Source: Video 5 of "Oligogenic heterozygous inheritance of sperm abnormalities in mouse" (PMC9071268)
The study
The authors cross mouse lines carrying truncating mutations in four genes (Cfap43, Cfap44, Armc2, Ccdc146), each linked, when both copies are lost, to multiple morphological anomalies of the sperm flagellum. They compare sperm and fertility in males carrying one to four of these mutations, each in a single copy, with control males.

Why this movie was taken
It is one of five representative recordings (wild type, then one, two, three and four heterozygous mutations). This one shows living sperm from a male heterozygous for all four genes. Sperm from the cauda epididymis swam out into M2 medium, were placed in a 100 µm deep Leja chamber at 37 °C and recorded by a computer-assisted sperm analysis (CASA) device. Single greyscale panel; sperm appear bright on a dark background; no fluorescent marker is mentioned. The blue rectangle is not explained. The stated CASA settings are 60 Hz and 45 frames, but this file has 19 frames, so its frame interval is unsure. No clock or scale bar is visible.

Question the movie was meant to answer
How do sperm from a male with this genotype move, in terms of the share of cells moving and the speed and path of those that do?

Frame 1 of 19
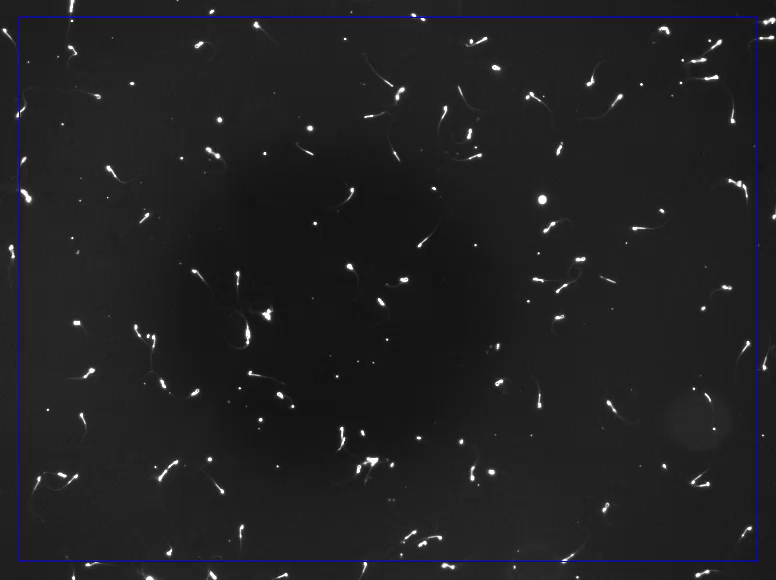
These are mouse sperm freshly released from the cauda epididymis. Each has a compact head, a midpiece wrapped in mitochondria and a long principal piece, all built around a 9+2 axoneme. Dynein motors slide neighbouring microtubule doublets, and regulated, alternating sliding becomes a bending wave that pushes the cell forward. From other work, CFAP43 and CFAP44 help tether inner dynein arms, ARMC2 supports assembly of radial spokes and the central pair, and CCDC146 is a microtubule-associated protein needed to build the flagellum. Here each gene keeps one intact copy, so the test is whether four partial losses add up to weaken the beat. Because developing germ cells share cytoplasm through bridges, sperm inheriting mutant alleles may still receive normal product.

Roughly a hundred sperm lie dispersed and pointing in all directions, with a few touching. Heads and midpieces scatter light strongly, while the principal pieces fade into thin arcs. Many flagella are gently curved, as expected mid-beat, but a stiff, bent tail could look the same. Some cells look short or doubled back at the neck or midpiece, possibly folded or tilted; in this deep chamber, faint or out-of-focus tails cannot be called short. The round specks are probably droplets or debris. One frame cannot show which cells swim.

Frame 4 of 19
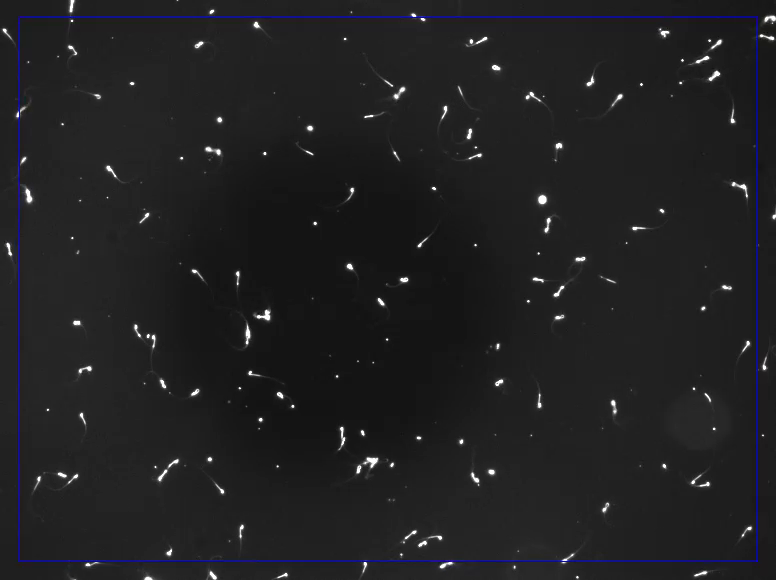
Only a minority of these sperm, between twenty and twenty-five of roughly a hundred, are visibly driving their flagella; most hold the same position and tail curve through all four frames. Many of the curves I took as possibly mid-beat are therefore resting shapes, since a beating tail would hardly return to the same phase every frame. Specks and idle cells do not drift, so the motion comes from the active cells themselves, presumably dynein-driven bending.

In the active cells, the head and midpiece swing while the cell makes little headway so far. One near the left edge of the field swings its head and then bends sharply near the midpiece; others pivot similarly, and one tangled group twitches in place. A few already edge forward: where three sperm meet at their tails, the one that beats slides its head away by about a quarter of its head-plus-midpiece length. Part of the swinging is ordinary recoil of the head against the tail's bend, so four frames cannot separate swimmers from pivoters. Idle cells may be dead, stuck or lacking a working axoneme, and the movie alone cannot tie them to the four mutations.

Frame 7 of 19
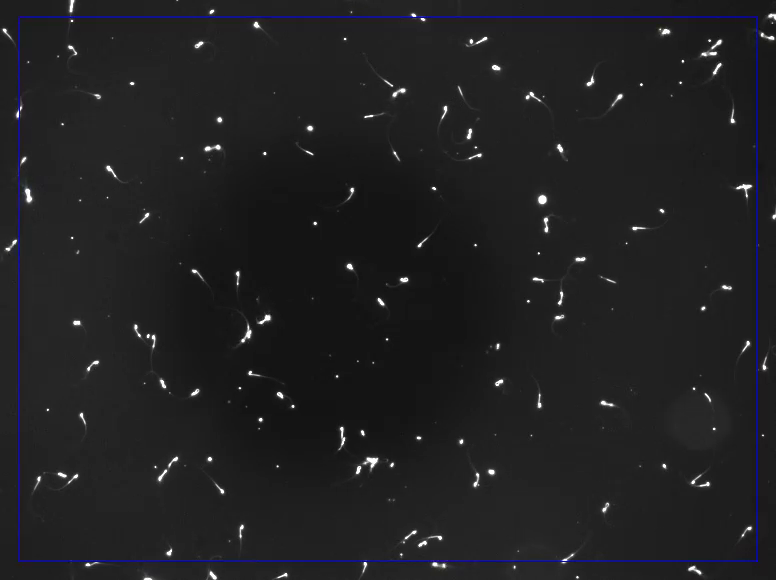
The active sperm are now separating into cells that advance and cells that turn bending force mainly into rotation. Since frame 4, about nine have moved their heads and midpieces on by a quarter to a half of that segment's length. In the lower right of the field, one sperm swings its head and midpiece through roughly seventy degrees while also shifting by nearly half that length, so a wide swing does not exclude headway. By contrast, one above the largest round speck whips its midpiece from one side to the other around a nearly fixed head. Dyneins in both kinds of cell can drive large bends. For the pivoters, a lopsided wave or a head held to the glass could explain the lack of travel.

Where three sperm meet at their tails, only one beats. Its head is now about half a head-plus-midpiece length from where it began, and the others' heads stay still, so any hold on its tail is loose or only apparent. Near the upper right corner, one of two advancing sperm has come up against an idle one and bends beside it. The rest of the idle majority remain fixed, and none clearly starts swimming.

If these 19 frames span the stated 45 at 60 Hz, they are about 40 ms apart, too coarse to follow each beat reliably.

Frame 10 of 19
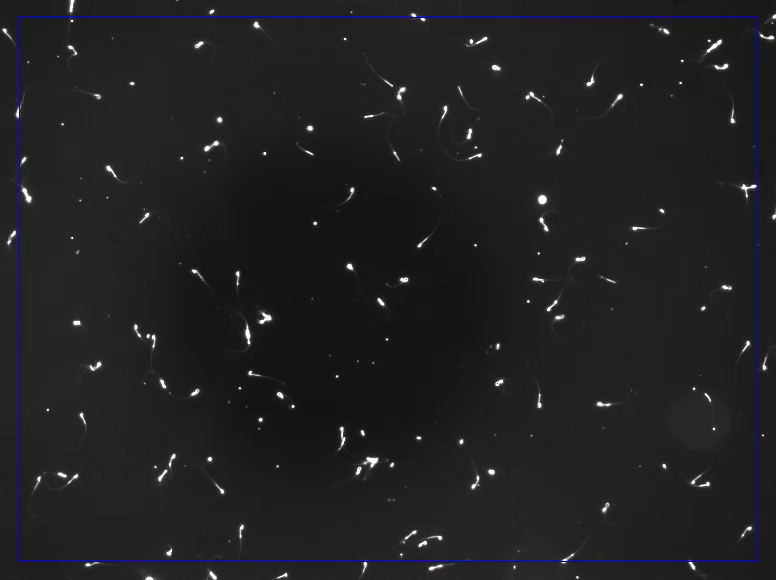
The travelling sperm keep converting repeated bends into headway, while the pivoters turn about a point. In the group of three joined near their tails, the one mobile sperm kinks behind its head, curls into a hook, then straightens in a new direction. Its axoneme can therefore form and release a bend, which argues against a rigid tail. During these three frames it also advances by more than half its head-plus-midpiece length, the fastest gain so far, although its tail still runs back to the meeting point and its two neighbours stay still. Crossing tails would look the same as joined ones, and steady advance favours crossing or slack.

The sperm above the largest round speck has turned its midpiece from one side of the head to nearly the opposite side, with almost no displacement and no visible partner. Contact between cells therefore cannot easily explain every pivoter; sticking to the glass or a lopsided beat remain possible. Near the upper right corner, the sperm that met an idle one now lies along it, while its companion bends into a shallow U and still moves forward. At the right edge, another active sperm is passing over an idle neighbour. Most others hold their shape, so I see no recruitment of idle cells.

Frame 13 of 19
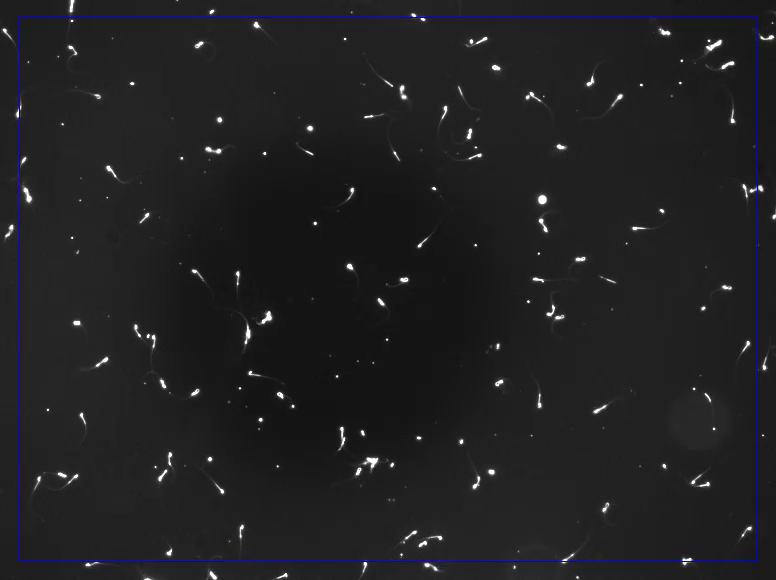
The active sperm are repeating bend cycles, which shows a working dynein switch, and in the travellers the cycles go on yielding headway. One at the left edge of the field flips its head and midpiece through a wide angle and returns almost to its starting pose within three frames, as expected when sliding alternates between opposite sides of the axoneme, yet it ends about a third of a head-plus-midpiece length further on. With such coarse sampling, that return need not be a single beat.

Further along the left side, a sperm folded behind its head opens into a nearly straight cell and gains about half that length. Unfolding alone cannot account for it, because the cell is now nearly a full head-plus-midpiece length from its place in frame 1.

The mobile member of the group of three kinks and hooks again, and its visible tail no longer reaches the old meeting point while its neighbours stay still. It has pulled or slid free, so it was not firmly anchored there. At the right edge, the active sperm has cleared its idle neighbour. By contrast, the sperm lying along an idle one near the upper right corner beats on with hardly any further advance, so contact may be holding that cell. The idle majority are unchanged; any part played by the four heterozygous mutations needs the control recordings.

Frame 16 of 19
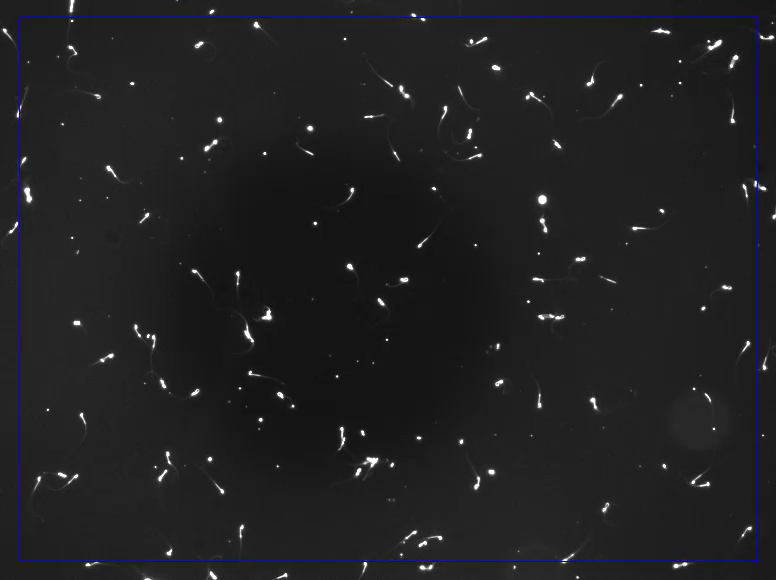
The active sperm keep spending dynein work on bending, and the split between travellers and pivoters persists. In one cell at the upper left edge, the flagellum loops back on itself and then opens to nearly straight while the head stays put. The bend therefore involves tail well behind the head, so an inability to form bends beyond the midpiece cannot explain this cell's lack of travel. Adhesion of its head probably can.

On the right side, the mobile sperm from the group of three, now passing an idle cell further on, straightens first, then swings through about a right angle, and still gains nearly half a head-plus-midpiece length. The lower-right sperm reverses its tilt within one frame and keeps rotating, but it too is carried forward, so its path is a wide zigzag rather than a pivot.

A CASA tracker would probably score the pivoters as motile without being progressive, because their heads shift from side to side with little straight-line gain. The travellers, which have kept a net direction since the first frame, would probably count as progressive. The idle majority remain unchanged, and among the pivoters this swinging cannot separate a lopsided beat from adhesion in every cell.

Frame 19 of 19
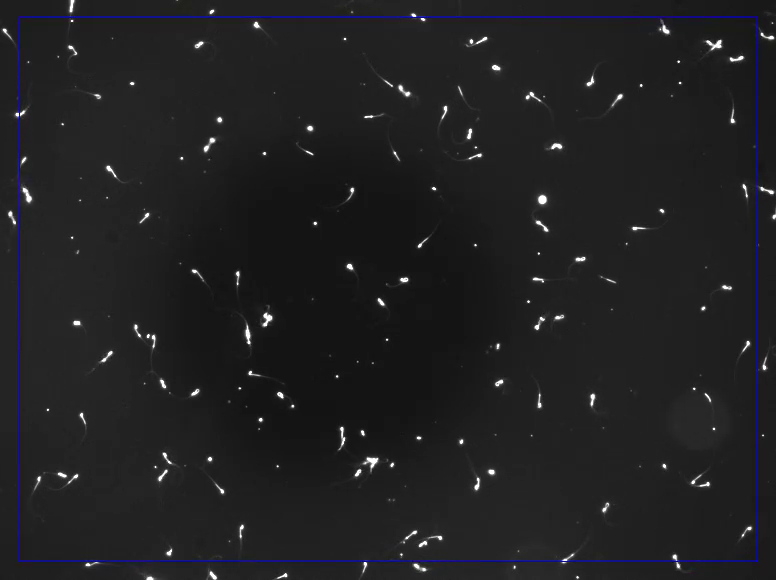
The active sperm end the movie with dyneins still reversing the bend, about nine of them clearly displaced and most of the others still turning in place. The sperm above the largest round speck re-forms a hook behind its head. The one just below the speck keeps its head in one spot while the midpiece and the base of the tail swing around it. Its head is therefore the fixed point, probably stuck to the glass, and the curved tail near the speck moves too freely to be held there.

The mobile member of the former group of three has passed the second idle sperm and kinks again; it now lies more than two head-plus-midpiece lengths from where it began. Near the upper right corner, one traveller turns by roughly sixty degrees while advancing, and the sperm that met an idle neighbour still swings across it without leaving.

No sperm crosses the field, but if the recording lasts about 0.75 s, even a progressive mouse sperm would probably travel about one body length or less. The firmer finding is that a minority beat, and within it some make steady headway while others rotate. The idle majority never started. Only the control and lower-order heterozygote recordings can show whether four partial losses caused this.

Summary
Sperm swim when dyneins slide the doublets of the 9+2 axoneme in alternation, sending bends along the flagellum. Here each of four genes needed to build or control the flagellum keeps one intact copy. Of roughly a hundred sperm, about twenty-five beat; the rest held one position and tail shape from frame 1 to 19 (about 0.75 s if the stated settings apply), and I saw none start swimming.

The beating cells fall into two groups. About nine advance by one to just over two head-plus-midpiece lengths, including two at the upper right, two at the bottom border, two on the left and one at the right edge; another leaves the field at the upper right corner. The fastest is the mobile member of the group of three, whose tail comes free of the meeting point by frame 13. Most of the others pivot about a fixed head, such as the sperm above and below the largest speck.

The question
Partly answered. Most sperm do not move; roughly a quarter beat, and about two in five of those make net headway, on short paths with wide head swings. If head and midpiece span about 30 µm and the timing holds, the travellers cover very roughly 45–95 µm/s in a straight line. Without a scale bar or certain interval, that is only indicative.

Counted the same way, about half the sperm beat in the wild-type movie, and about 30%, 34% and 22% with one, two and three heterozygous mutations. About 25 wild-type sperm pass the displacement cut-off that 7 pass here, and the three others give about 11, 8 and 5. So fewer sperm beat and travel here than in wild type, but the fall is not graded from one to four mutations. Sperm that pass the cut-off go almost as far as in wild type (median 1.6 against 1.8 head-plus-midpiece lengths), which suggests the share of swimmers differs more than their speed. One field per genotype cannot give a reliable percentage or prove a genetic cause. In other work, loss of one Cfap43 copy already impaired progressive motility (PMC5814398).

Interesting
1. Activity looks nearly all-or-none: most cells bend strongly or not at all. One near the bottom is an exception, swinging strongly early and almost still by the end. Dead cells, lost ATP supply or axonemes that failed assembly could explain the idle ones. The split is fairly certain, its cause unknown. A viability dye, ATP reactivation of demembranated sperm and electron microscopy would separate these.

2. Pivoting and advancing sperm share one field, here and in the wild-type movie, so pivoting is not special to this genotype. Several pivoters keep the head fixed while the tail sweeps, which favours heads stuck to glass; a lopsided beat remains possible for others. Differing allele combinations among sperm are a weaker guess, since product sharing through bridges argues against them. Faster imaging in non-stick chambers, then single-sperm genotyping, would test it.

3. Contact has different outcomes. One sperm slides free of two tails, one at the right edge passes over an idle neighbour and swims on, and one at the upper right advances until it meets an idle sperm, then beats beside it with little further headway. Weak adhesion, overcome by some and not others, would explain this, but in the first two cases overlap in the 100 µm depth could mimic contact. I am sure of the separations and the stall, unsure of the contact. Imaging at several depths, or pulling with optical tweezers, would tell.

